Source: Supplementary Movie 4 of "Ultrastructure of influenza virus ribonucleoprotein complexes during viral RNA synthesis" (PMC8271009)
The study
The authors purify ribonucleoprotein complexes (vRNPs: viral RNA, nucleoprotein and polymerase) from influenza A virions (A/Puerto Rico/8/34, H1N1), let them make RNA in a tube with ApG primer, and image them by high-speed atomic force microscopy (HS-AFM) and cryo-electron microscopy.

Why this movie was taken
It is one of the tests of whether RNA associated with vRNPs is single- or double-stranded. After RNA synthesis, J2 antibody against double-stranded RNA (1 µg/mL) was added in the tube for 2 h at 4 °C; the sample was then placed on bare mica and scanned in buffer at room temperature. No cells are present. The sample here is vRNPs with RNA the authors call folded or structured. There is no stain or fluorescent marker: the image is surface topography, with brighter presumably meaning taller. Single panel, scan area 300 × 300 nm, observation period 9 s; HS-AFM images were generally taken at 2 per second. No clock or scale bar is visible in the frames supplied.

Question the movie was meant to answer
Does an antibody against double-stranded RNA attach to the RNA associated with these vRNPs, and if so, where and how much?

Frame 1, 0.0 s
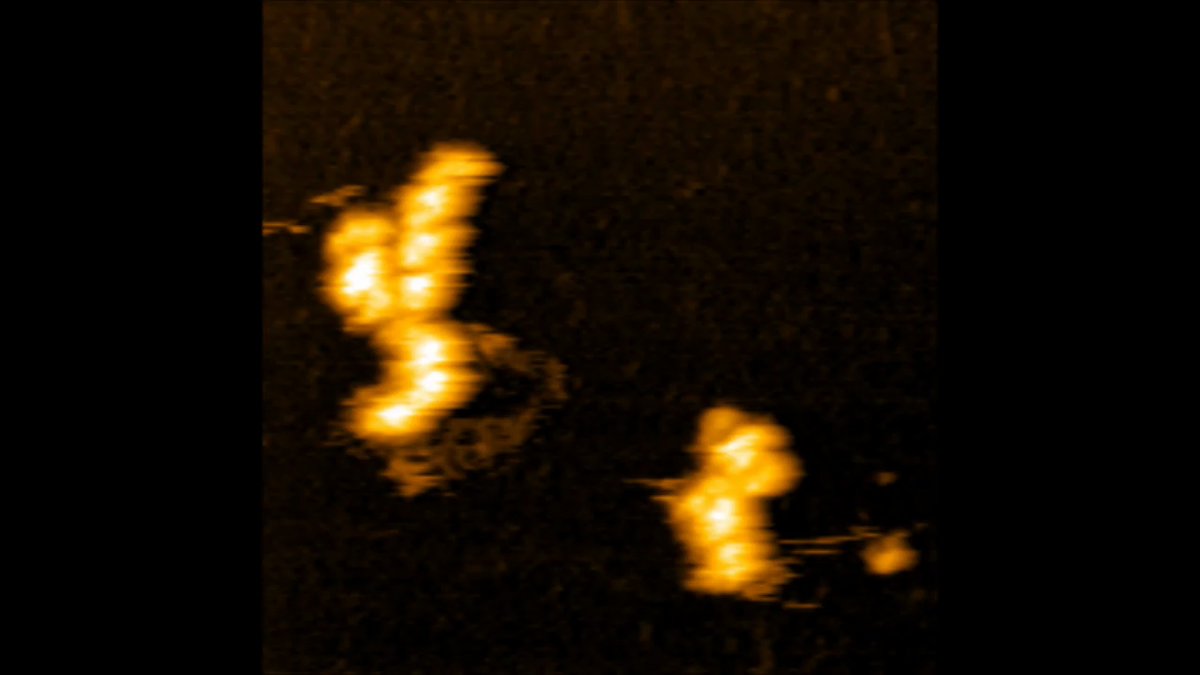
Influenza vRNPs are rod-like, double-helical assemblies in which nucleoprotein coats the viral RNA and one polymerase holds both RNA ends. During synthesis the polymerase copies the template, here from an ApG primer, and the RNA product normally leaves as a single strand. If product pairs with template or with itself, it could form duplexes. J2 recognises double-stranded RNA; in other work it needs about 14 base pairs to be detected and is retained well only above about 30 (PMC12816604), so its stable attachment would reveal sustained duplex. Because J2 was added hours earlier, this movie tests whether it is bound and stays bound, not how it arrives.

Two tall assemblies lie on the mica. The longer, about 135 nm, is bent midway and keeps ridges roughly 17 nm apart along its upper arm, consistent with helical turns of nucleoprotein. A tall lobe, roughly 30 × 50 nm, sits against it; it is too large for one IgG, and could be folded RNA, clustered antibodies or another vRNP piece. A much lower, ragged loop beside its lower arm is probably RNA with little nucleoprotein. Two spots on it stand above the thin strands, one at its upper attachment and one beneath the arm's tip; either could be an RNA fold or bound protein. The shorter assembly, about 85 nm, is lumpier, perhaps because RNA is folded onto it. A separate particle about 20 nm wide nearby could be J2 after tip broadening, but free protein fits too. Streaks beside it suggest loosely held, moving material. Height alone cannot yet identify bound antibody.

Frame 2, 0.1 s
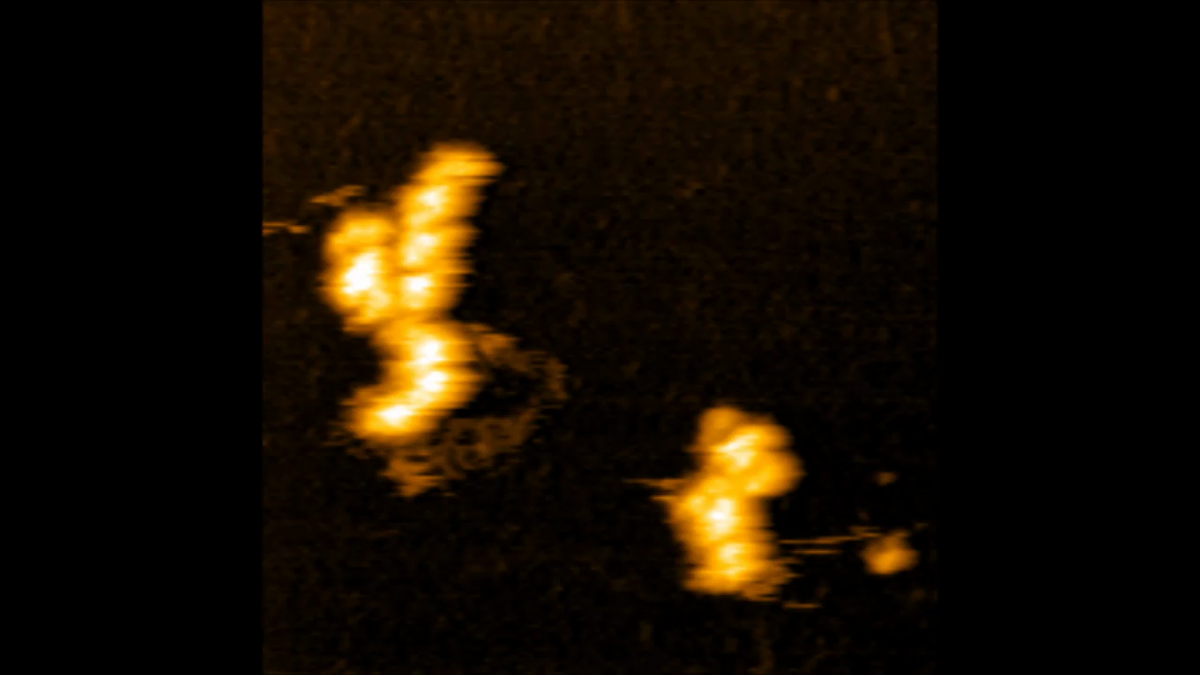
Neither vRNP, nor the low loop of probable RNA, nor the separate small particle changes over this 0.1 s, and this says nothing yet about how firmly anything is bound. Even the brief streaks beside the shorter vRNP, which mobile material would be unlikely to reproduce exactly, recur unchanged. At about two scans per second, this is almost certainly the same scan shown again, not a second look at the molecules.

The stillness therefore cannot be taken as evidence that J2 is stably attached, or that the RNA is rigid. The useful test comes with the next true scan: an antibody held on duplex RNA should stay with its vRNP and move with it, whereas free protein, or antibody resting on the mica, could drift independently. The tall lobe against the longer vRNP and the separate particle both remain unidentified.

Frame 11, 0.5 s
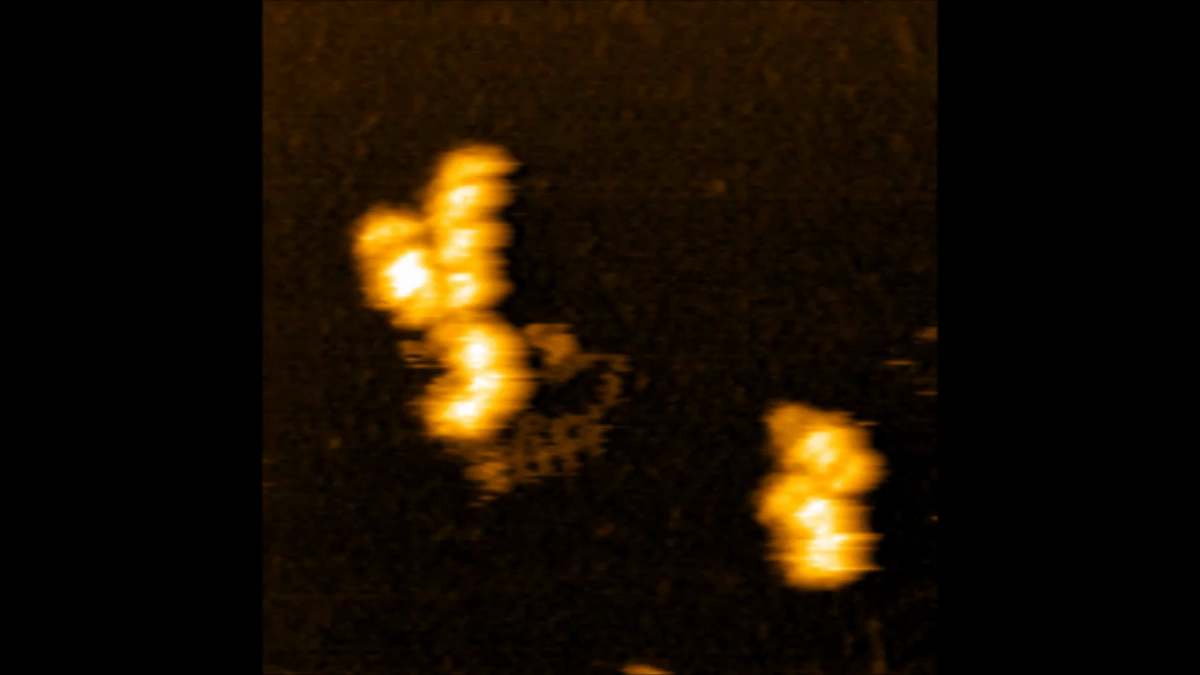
Both vRNPs keep their nucleoprotein architecture into what is clearly a new scan: the longer one retains its regular ridges, and the shorter one its lobed outline. They have not travelled independently. All features shift the same way, and increasingly toward the later-scanned end of the image, so the displacement and the altered bend are probably scanner drift.

The tall lobe keeps its place against the longer vRNP, and the low loop of probable RNA stays beside the lower arm, so both seem held, by each other or by the mica. Where the loop meets the arm, the low knob seen at the start is now more distinct, about 20 nm wide; it could be bound J2 or an RNA fold. The separate particle is gone, but the same drift would carry it out of view, so this is not evidence of release.

Real change is limited to loose material. The earlier streaks and the ragged fringe on the shorter vRNP's lower end are no longer seen, while that end now streaks, suggesting local mobility. A low fringe appears at the longer vRNP's bend, and a different particle, well away from the earlier one, is now cut by the scan edge.

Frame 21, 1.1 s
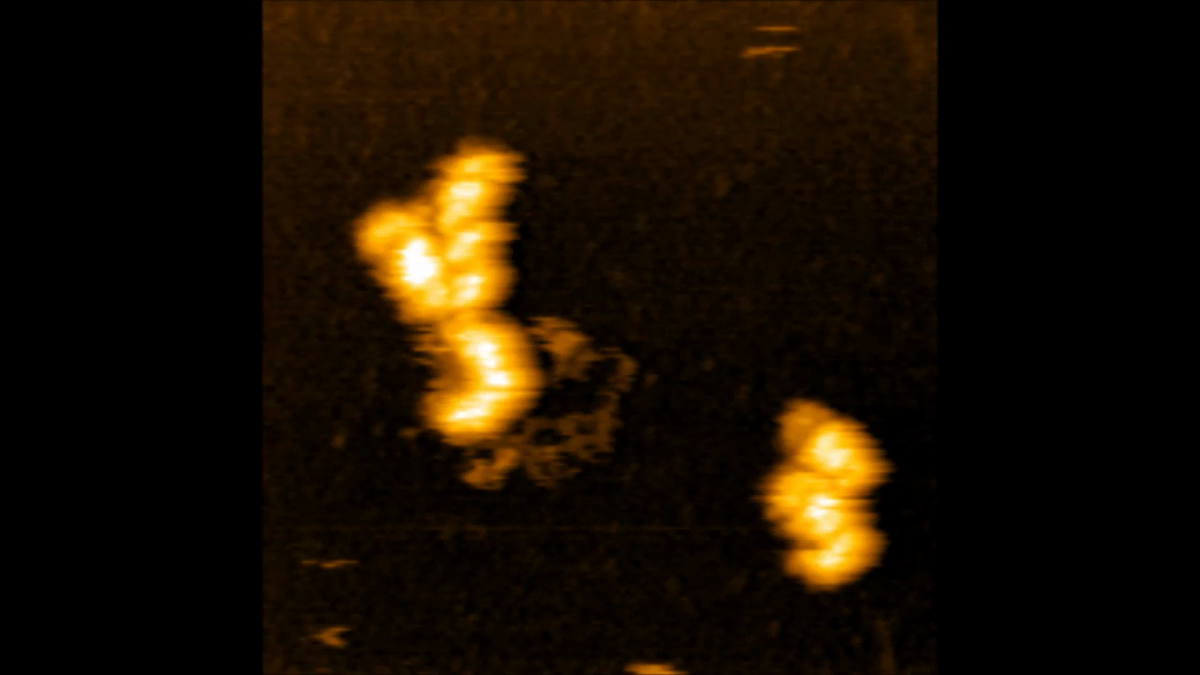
The tall lobe is loosely hinged to the longer vRNP rather than fused to it. Its outer end stays put while its lower flank swings about 10 nm toward the vRNP's bend, further than the ridges scanned on the same lines, so drift alone cannot explain it. That fits a separate piece of vRNP or folded RNA resting against the helix.

The low loop also rearranges while keeping its attachments. Its patches thin and regroup, as flexible, weakly adsorbed RNA might, but the knob at its junction keeps its place and height and only its outline becomes more ragged. That leaves an RNA fold and bound J2 both open. The lower arm looks more curved, but scan distortion may contribute.

The shorter vRNP's lower end, streaky before, now resolves into a distinct oblique lobe, so that mobility was temporary and the nucleoprotein packing persists.

Brief streaks roughly 20 nm wide appear on bare mica, away from either vRNP. They are probably particles diffusing past the tip, perhaps unbound J2 or free protein. No antibody visibly attaches.

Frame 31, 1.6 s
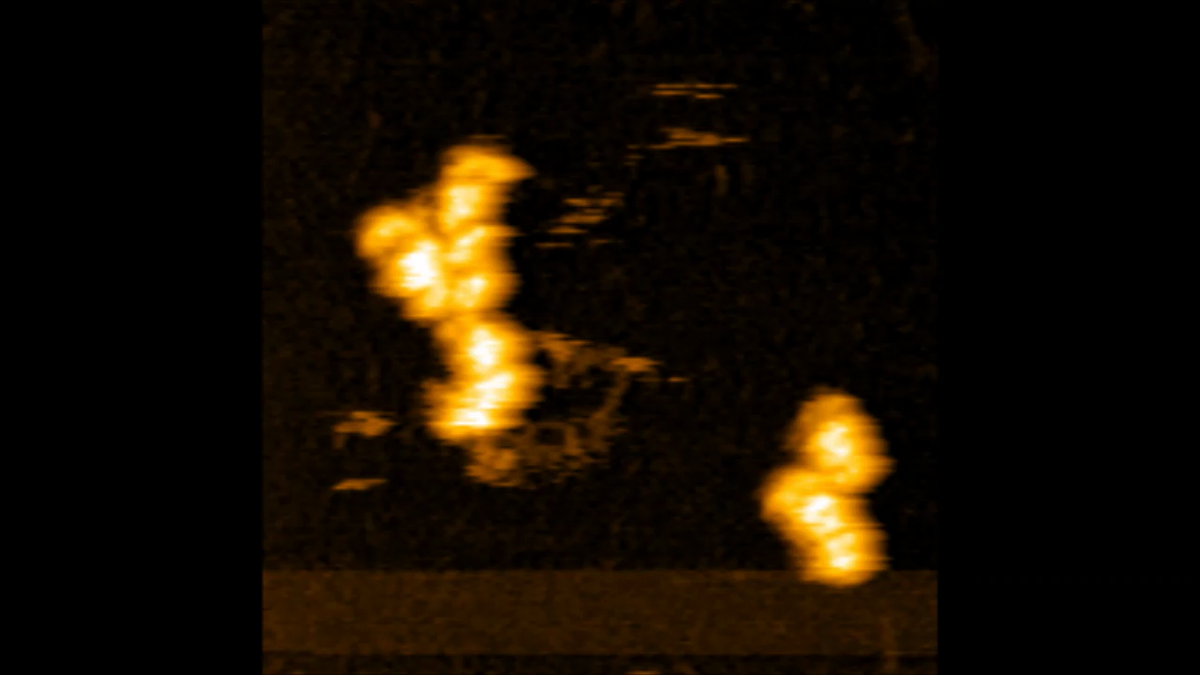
The shorter vRNP flexes between its segments without coming apart. Its lower lobe swings about 4 nm farther out from beneath the middle lobe, so the two now form a continuous, slanting, ridged rod, while a deeper notch separates both from the upper lobe. The low shoulder on its upper end has also shifted or been partly covered. Nucleoprotein segments are probably rocking about flexible joints, though the moving tip may help push them. The longer vRNP's lower arm likewise loses part of its C-shaped curve, so that bend was temporary or partly a scan distortion.

The low loop stays attached at both ends and keeps its raised knob near the upper attachment, but its far side thins to a narrow strand and its outer corner streaks outward by roughly 10–25 nm. Loosely adsorbed RNA would do this; a particle touching it briefly is an alternative.

More streaks cross the bare mica, some near the longer vRNP, probably unbound protein or J2 still diffusing. None has visibly settled on RNA, so antibody binding remains unproven.

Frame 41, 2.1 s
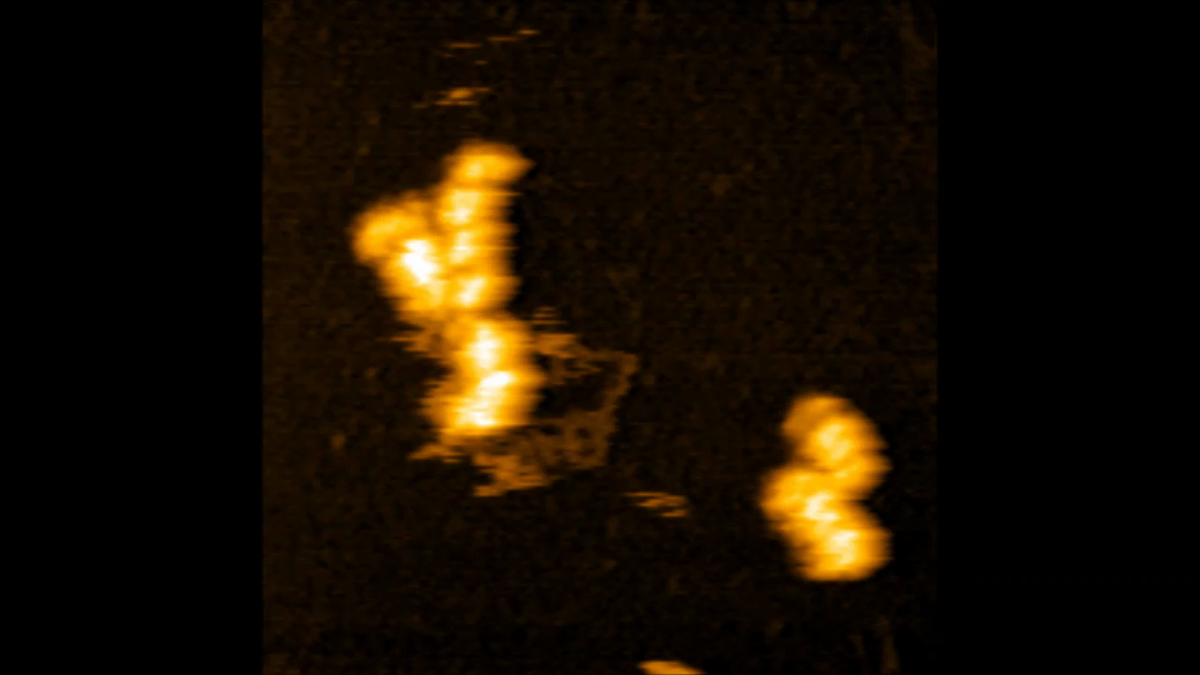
The low loop behaves as a tethered, flexible network that keeps its connections while its strands shift. Its far side is again a continuous strand meeting the top in a sharp corner, so last scan's outward streak was brief flutter or a passing particle. A small opening in its lower part now lies about 10–15 nm farther from the vRNP, and the raised spot beneath the arm's tip has spread into a ragged foot. A compact, stably bound IgG would be less likely to change shape this way, so folded RNA fits better there. The separate knob at the upper attachment still keeps its place. Slightly raised background may add to the filling-in.

Low fringes also appear at the longer vRNP's lower tip and again at its bend, where one was visible at 0.5–1.1 s, perhaps loose RNA or briefly trapped protein. The shorter vRNP's upper shoulder returns, supporting reversible rocking.

Streaks on mica have all changed place, as diffusing particles would. A particle cut off by the scan edge lies within about 10 nm of the one cut there at 0.5 and 1.1 s, so it is probably the same adsorbed particle rather than the one that drifted out of view earlier. No lasting J2 attachment is evident.

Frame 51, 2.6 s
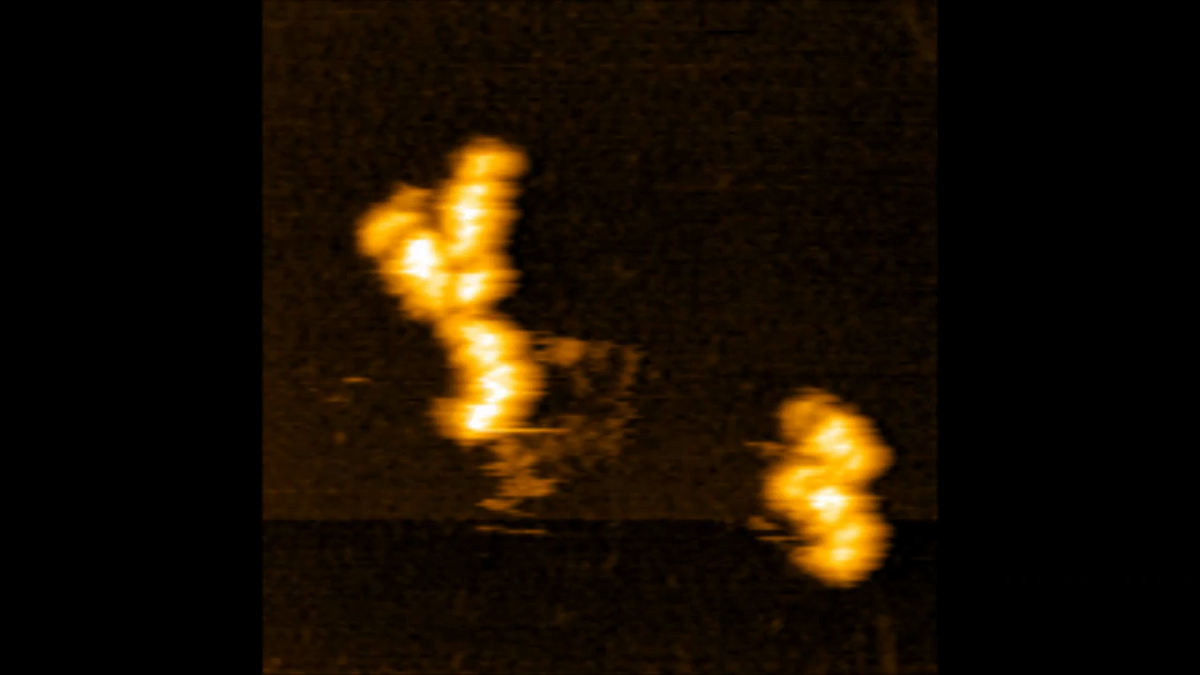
The longer vRNP's nucleoprotein core holds while lighter material around it keeps moving. The fringes at its bend and lower tip are gone within one scan, leaving a smooth outline with a zigzag crest, so they were probably brief contacts or mobile strands, not stable coating. The lower arm's curve changes little.

The loop keeps its outline but its far side breaks into faint patches. Flexible RNA lifting partly off the mica would do this, though an uneven height baseline in this scan also lowers contrast. The foot stretches roughly 5–15 nm farther from the arm and ends in streaks, as loosely held strands would. Near the upper attachment the knob is now a compact lump roughly 15 nm wide. A raised spot has stood there in every scan so far, so its position persists; a stable RNA fold fits, and so would one bound J2.

The shorter vRNP keeps its three lobes, with new streaks at the notches between them, suggesting passing protein or loose RNA. The edge particle has gone, by diffusion or drift, without visibly binding either vRNP.

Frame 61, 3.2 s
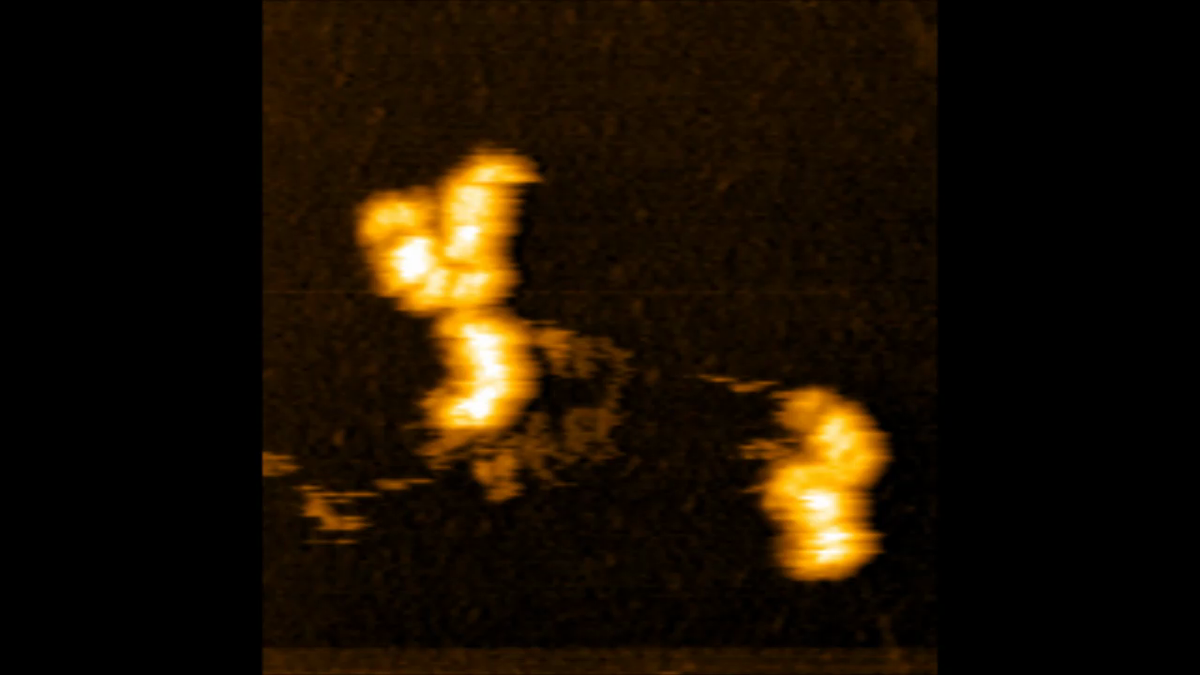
The shorter vRNP rocks at the joint below its upper lobe. Its middle and lower lobes swing together by about 5 nm while the upper lobe barely moves, and the notch between them closes into a short upright rod. This differs from the slanting rod of 1.6 s and is closer to the shape at 0.5 s. Flexible joints between nucleoprotein segments would allow this, with the tip perhaps helping. The longer vRNP flexes too: its upper tip hooks outward and the tall lobe stands more upright against it, above a sharper waist.

The low loop stays tethered. The compact lump at its upper attachment spreads into a ragged strand, but its highest point stays in place, so the change of outline favours an RNA fold without excluding J2. The foot instead gathers into an uneven clump about 20 nm wide, and a fringe returns at the vRNP's lower tip.

Particles on the mica linger longer now. One leaves a stepped trail between open mica and that tip, probably free protein or J2 wandering during the scan; without the scan direction, arrival and departure cannot be distinguished. Low material persists at the shorter vRNP's upper notch, but could be RNA or protein.

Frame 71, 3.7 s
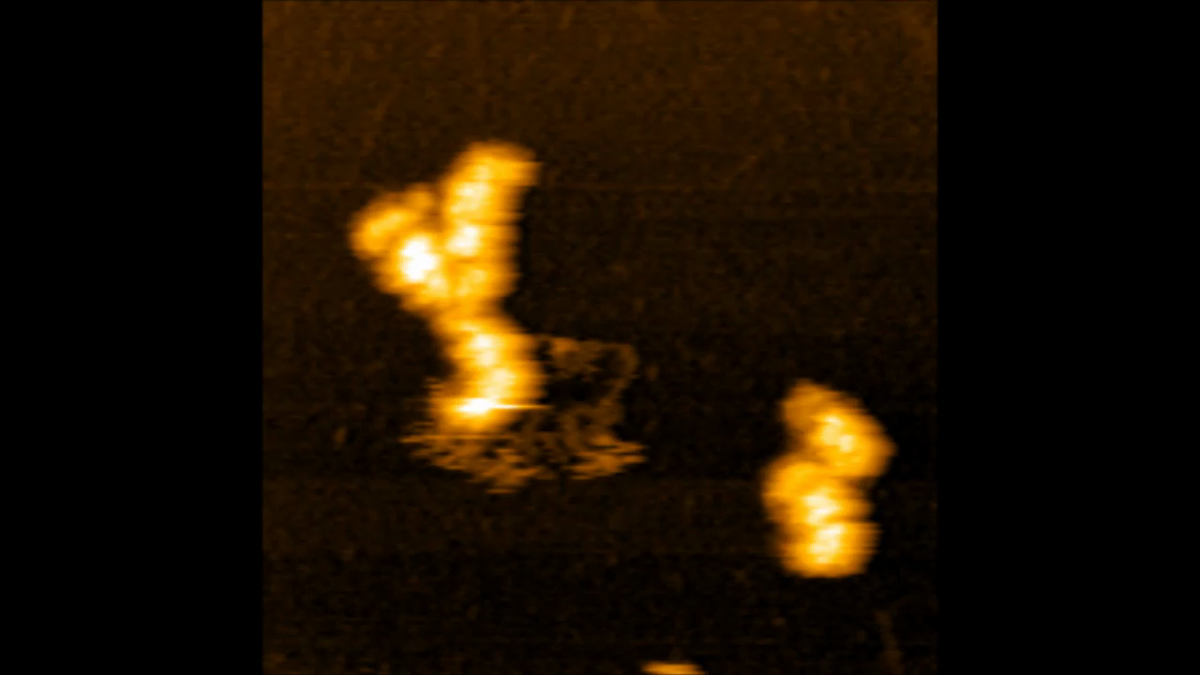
The RNA-like network at the base of the longer vRNP spreads while staying tethered. The 20 nm clump at its foot loosens and joins the tip fringe in a ragged, streaky fan about 60 nm across, so this clump does not persist as a compact J2 particle would. The loop's far side is again a thin strand with a sharp corner, while material gathers in a new streaked patch about 30 nm wide at its lower outer end. Flexible RNA regrouping on the mica explains both. The raised spot at the upper attachment is smaller and lower, but still there. The wandering particle near the tip is gone; it may have diffused away, but its joining the fan cannot be excluded.

The nucleoprotein cores change less. The tall lobe tips outward again and the upper tip loses its hook, so both movements were reversible. The shorter vRNP keeps its three lobes, but the low material at its upper notch has gone, favouring a brief contact over stable binding. A particle is again cut by the scan edge, close to where one lay at 2.1 s; it remains unidentified.

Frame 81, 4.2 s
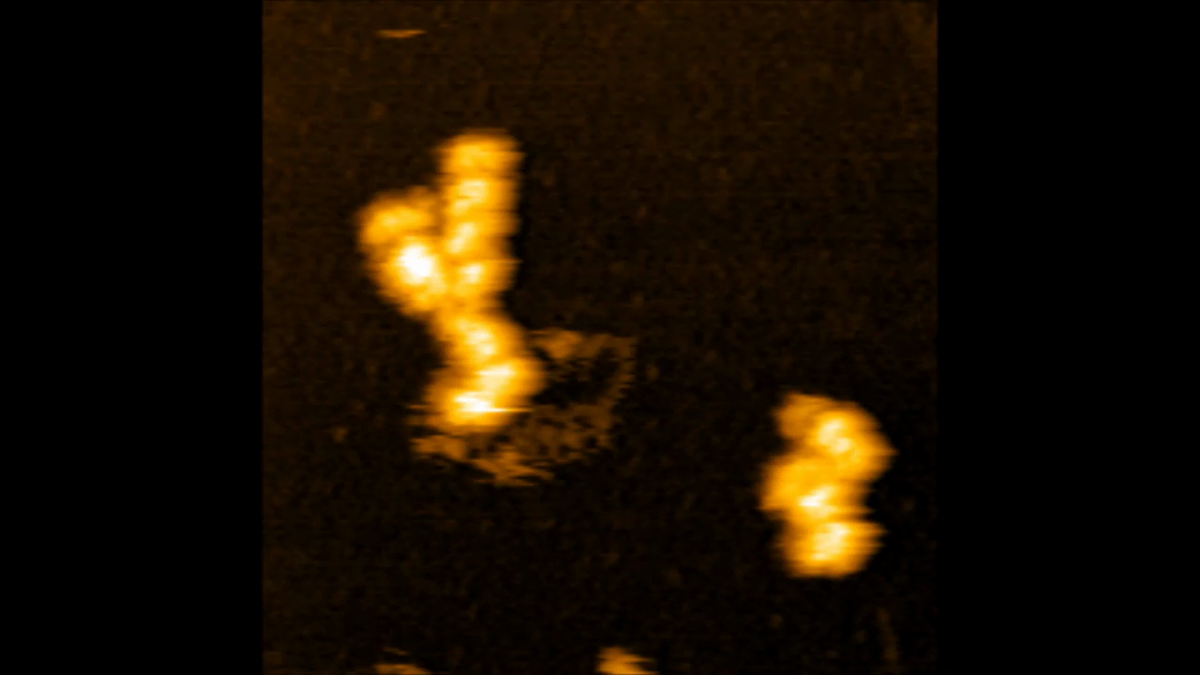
The longer vRNP flexes as a jointed helix: its upper arm straightens, bringing the tip back about 8 nm from its outward lean, while the waist stays put. Four ridges now stand about 17-18 nm apart, so the nucleoprotein turns survive the bending. The tall lobe's outer end draws slightly inward, still hinged at its base.

The RNA-like network contracts again. The streaked patch at its lower outer end is gone after one scan, and the foot is now a diffuse mesh beneath a wider opening. The fringe at the vRNP's lower tip has persisted for three scans, so I now favour tethered RNA there over the brief contact I suggested earlier. A low patch about 20 nm wide also remains at the upper attachment, where it has repeatedly changed shape; a recurring RNA fold fits, though bound J2 is not excluded.

The shorter vRNP's upper end shortens by about 5 nm, probably by rocking. Particles at the scan edge and a brief streak on open mica suggest unbound protein, with no visible attachment.

